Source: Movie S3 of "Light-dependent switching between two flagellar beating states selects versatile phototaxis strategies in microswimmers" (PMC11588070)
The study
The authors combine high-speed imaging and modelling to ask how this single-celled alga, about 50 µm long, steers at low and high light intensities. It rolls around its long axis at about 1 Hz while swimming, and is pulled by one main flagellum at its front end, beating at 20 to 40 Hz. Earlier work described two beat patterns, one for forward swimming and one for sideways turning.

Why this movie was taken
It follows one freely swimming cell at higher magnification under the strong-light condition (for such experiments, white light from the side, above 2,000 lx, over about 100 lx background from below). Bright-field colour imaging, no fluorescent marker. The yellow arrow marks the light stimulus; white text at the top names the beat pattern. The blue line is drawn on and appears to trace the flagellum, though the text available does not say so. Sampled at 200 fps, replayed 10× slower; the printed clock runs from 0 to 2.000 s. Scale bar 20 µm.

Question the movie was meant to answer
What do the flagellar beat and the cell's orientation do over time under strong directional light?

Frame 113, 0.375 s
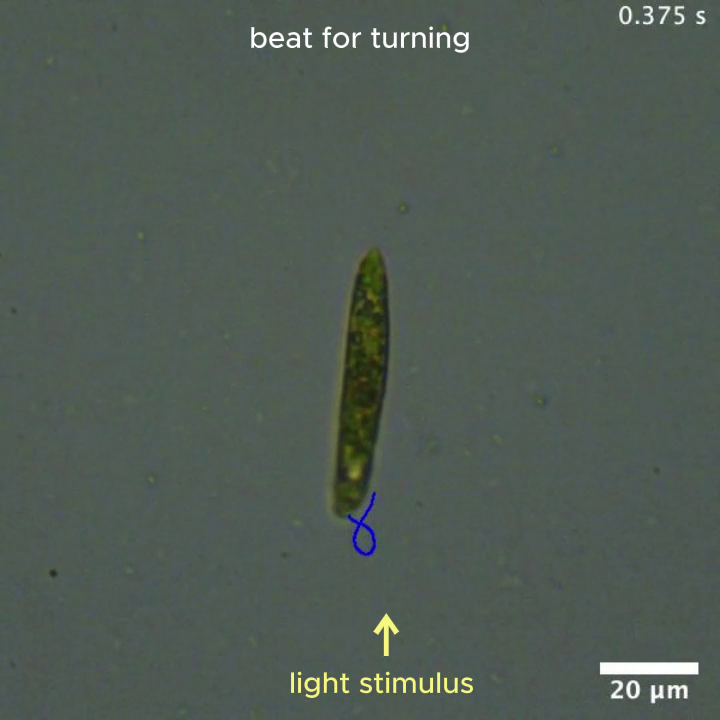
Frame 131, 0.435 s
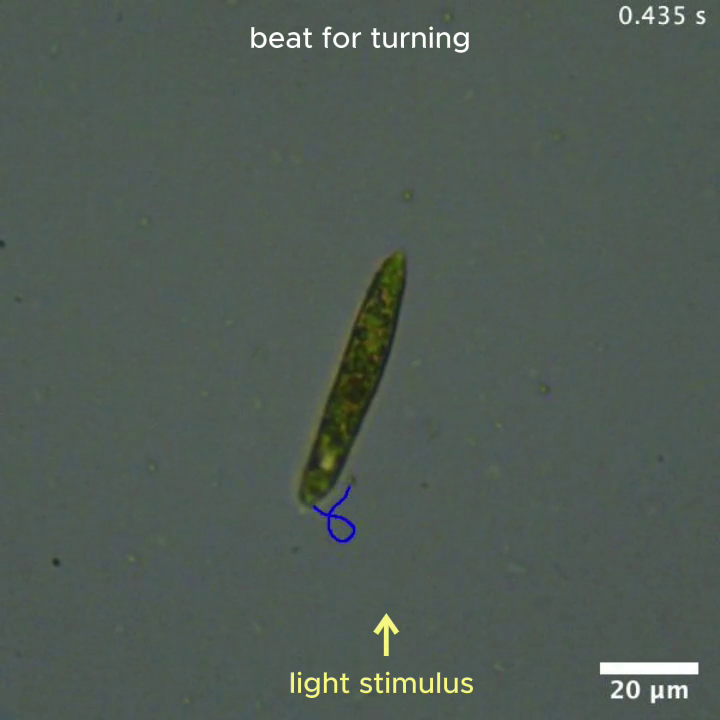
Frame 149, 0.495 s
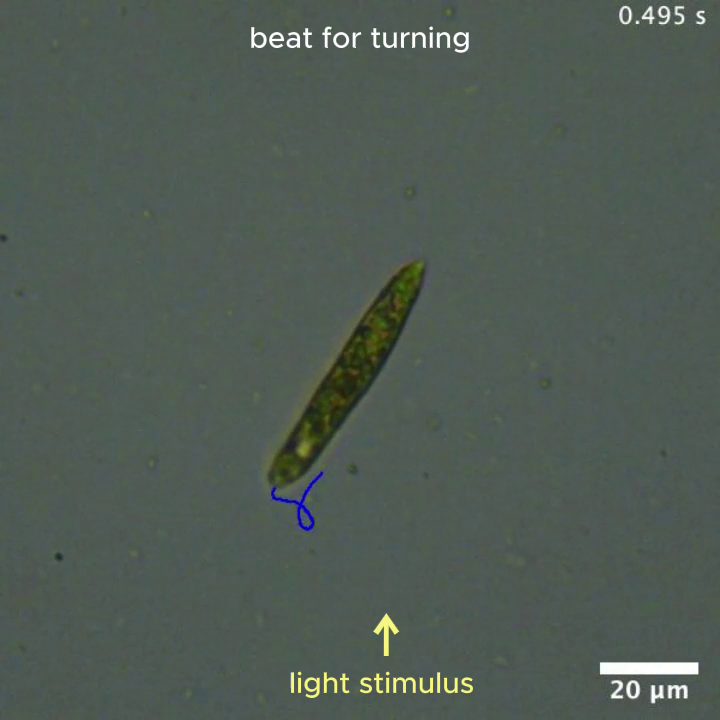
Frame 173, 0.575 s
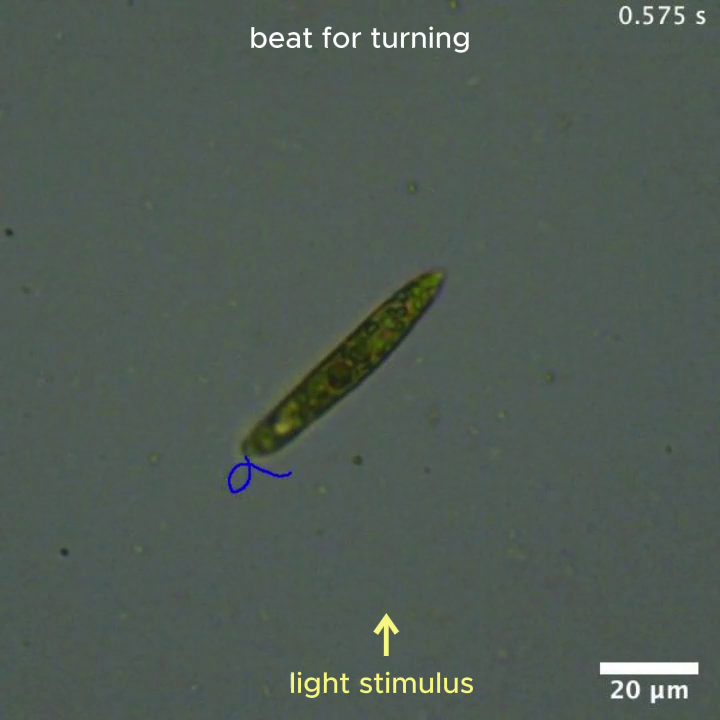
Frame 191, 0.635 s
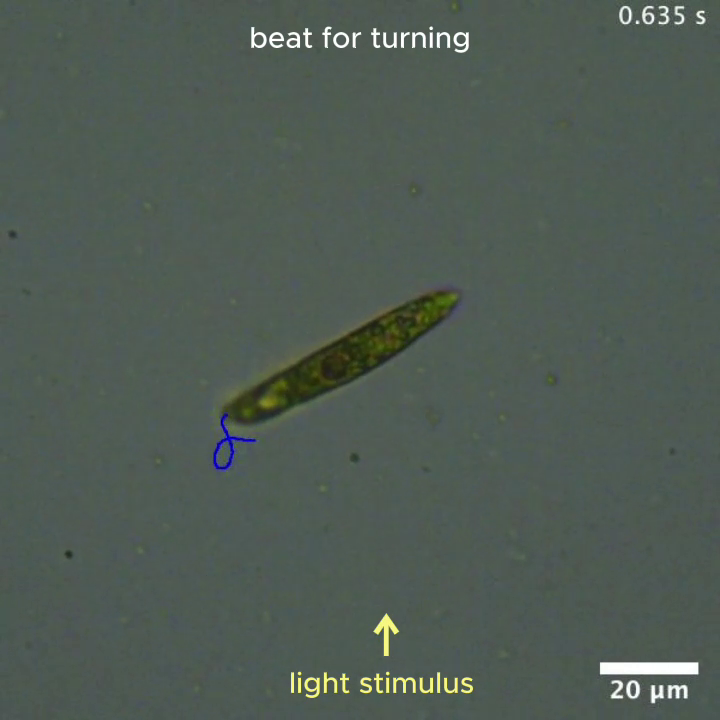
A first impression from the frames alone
Roll nearly stops during the turn, with one body side held toward the turn. Seen: surface and internal patterns slide at about 2 Hz before and after the turn, but are nearly fixed from about 0.3 to 0.6 s and advance only a fraction of a turn by about 1.05 s. The background says the cell rolls while swimming and does not say that turning stops it. Inference: without roll, kicks add up in one plane, so an open-loop beat can reverse the cell. The last visible eyespot position puts it on the flank toward the turn, so the flagellar side would face the source at broadside and the eyespot would not shade the receptor. That could hold the turning beat on. The eyespot is not clear in the frozen frames, and the front is blurred at about 0.7-1.0 s.

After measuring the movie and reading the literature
One Euglena nearly stopped rolling while turning around
In one filmed turn, a Euglena that rolled about its long axis almost twice a second nearly stopped rolling for about 0.75 s while it swung round by nearly 180 degrees under bright light, apparently with its red eyespot side on the inside of the turn.

This rests on one turn of one cell (1 of 1); none of the three other movies opened can show free roll in this detail, so whether it is general is untested.

Euglena corkscrews as it swims: its flagellum pulls it forward while the body rolls. I asked whether that roll stops in a turn by straightening the cell in each frame and matching its internal pattern to the later rolling sequence.

It nearly does. The cell rolled at about 2 turns per second before the turn. From 0.29 to 0.70 s the rate was -0.14, while the body swung at 200 degrees per second. The sharp rear half alone gave -0.11, and blurring rolling frames did not fool the method, so lost focus does not explain it. The stop coincides with the authors' label "beat for turning".

Against a complete stop, the rate from 0.70 to 1.02 s was +0.46, a quarter of normal. The cell was tilted by about 27 degrees, which could fake about that much slip, but I did not test the sign, and my one-plane fit to the tilt is loose, missing by about 12 degrees early on. "Nearly stops" is the safe wording. The restart is also poorly timed.

A calculation shows why this matters: with the measured swing, a cell rolling at 1.9 turns per second would stray only 38 degrees, whereas without roll it would reverse. It takes the projected swing as the body's own and is a consistency check. The cause is inferred: the looping swimming beat makes the roll, and the turning beat probably does not. No torque was measured.

The eyespot reached the inner flank just before the freeze, and frozen frames match later ones with it there; it was not seen directly during the freeze. The source paper already draws this side, though paw angle varies among its cells. Its model also already lets light drive turning. Nothing here tests whether an unshaded receptor holds the beat on.

The part I did not find in the text passages, Figs. 1, 3, 4, 8 and supplement sections read is the roll arrest. The model rolls at every step, and Fig. 8C shows steering at 1 Hz roll, although the text allows several beats per roll. Figs. 2, 5, 6 and 7 were not opened. The key earlier paper was unavailable, and non-rolling sperm show the same geometry. Novelty is therefore uncertain; roll rate against beat state over many turns would decide.

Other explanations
1. Blur or lost texture looks like a freeze (2%). Against: sharp rear half agrees and blurred rolling frames keep their unblurred rate.
2. Normal roll hidden by viewing geometry (2%). Against: about 1.4 turns would be expected in 0.75 s; tilt could account for about 0.15 turn.
3. Slow true roll rather than none (35%). For: +0.46 rev/s late in the turn. Against: net slip is the size tilt alone could make, but its sign was not tested and the tilt fit is loose. The finding is therefore "nearly stops".
4. Wall contact or drag stops roll (7%). For: the front leaves focus; walls unseen. Against: the stop coincides with the labelled beat switch, when tilt is about 7-10 deg. Not directly testable.
5. Roll arrest is a separate act, or chance coincidence with this one switch (12%). Not excluded with one event.
6. Repeated or spliced frames (under 1%). Against: consecutive decoded frames all differ and yaw continues.

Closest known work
Nearest opened: PMC11588070 (source). Same beat switch, turn side and light rule; differs in treating roll as continuing during steering. Left as new: a measured near-arrest of roll through one complete turn.
PMC8075587 (opened, passages): swimming beat produces rotation about the long axis; roll in turns not found.
PMC5325543 (opened, passages): "on-site rotation" and tumbling under strong blue light; roll not resolved.
PMC9605500, PMC9986316 (opened, passages): rolling as a scanning motion; no arrest found.
PMC4354980 (opened, passages): non-rolling mouse sperm circle because an asymmetric beat adds up; same geometry, another cell.
Not readable: PMC5740643. Not found: Tsang 2018 Nature Physics, the key earlier paper on the turning beat, and the classic avoiding-reaction papers. Any may already describe this.

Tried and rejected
Redness tracking of the eyespot was too noisy; whole-pattern matching replaced it. The blur control first crashed and was rerun. The one-plane fit was tried as independent proof of no roll and demoted: it misfits early tilt by about 12 deg. Yaw steps at 19.6 Hz were seen but not used. Roll in S1 was not attempted. S8 on-screen labels (darkness, low light) differ from its listed title. Searches gave no Euglena roll arrest.

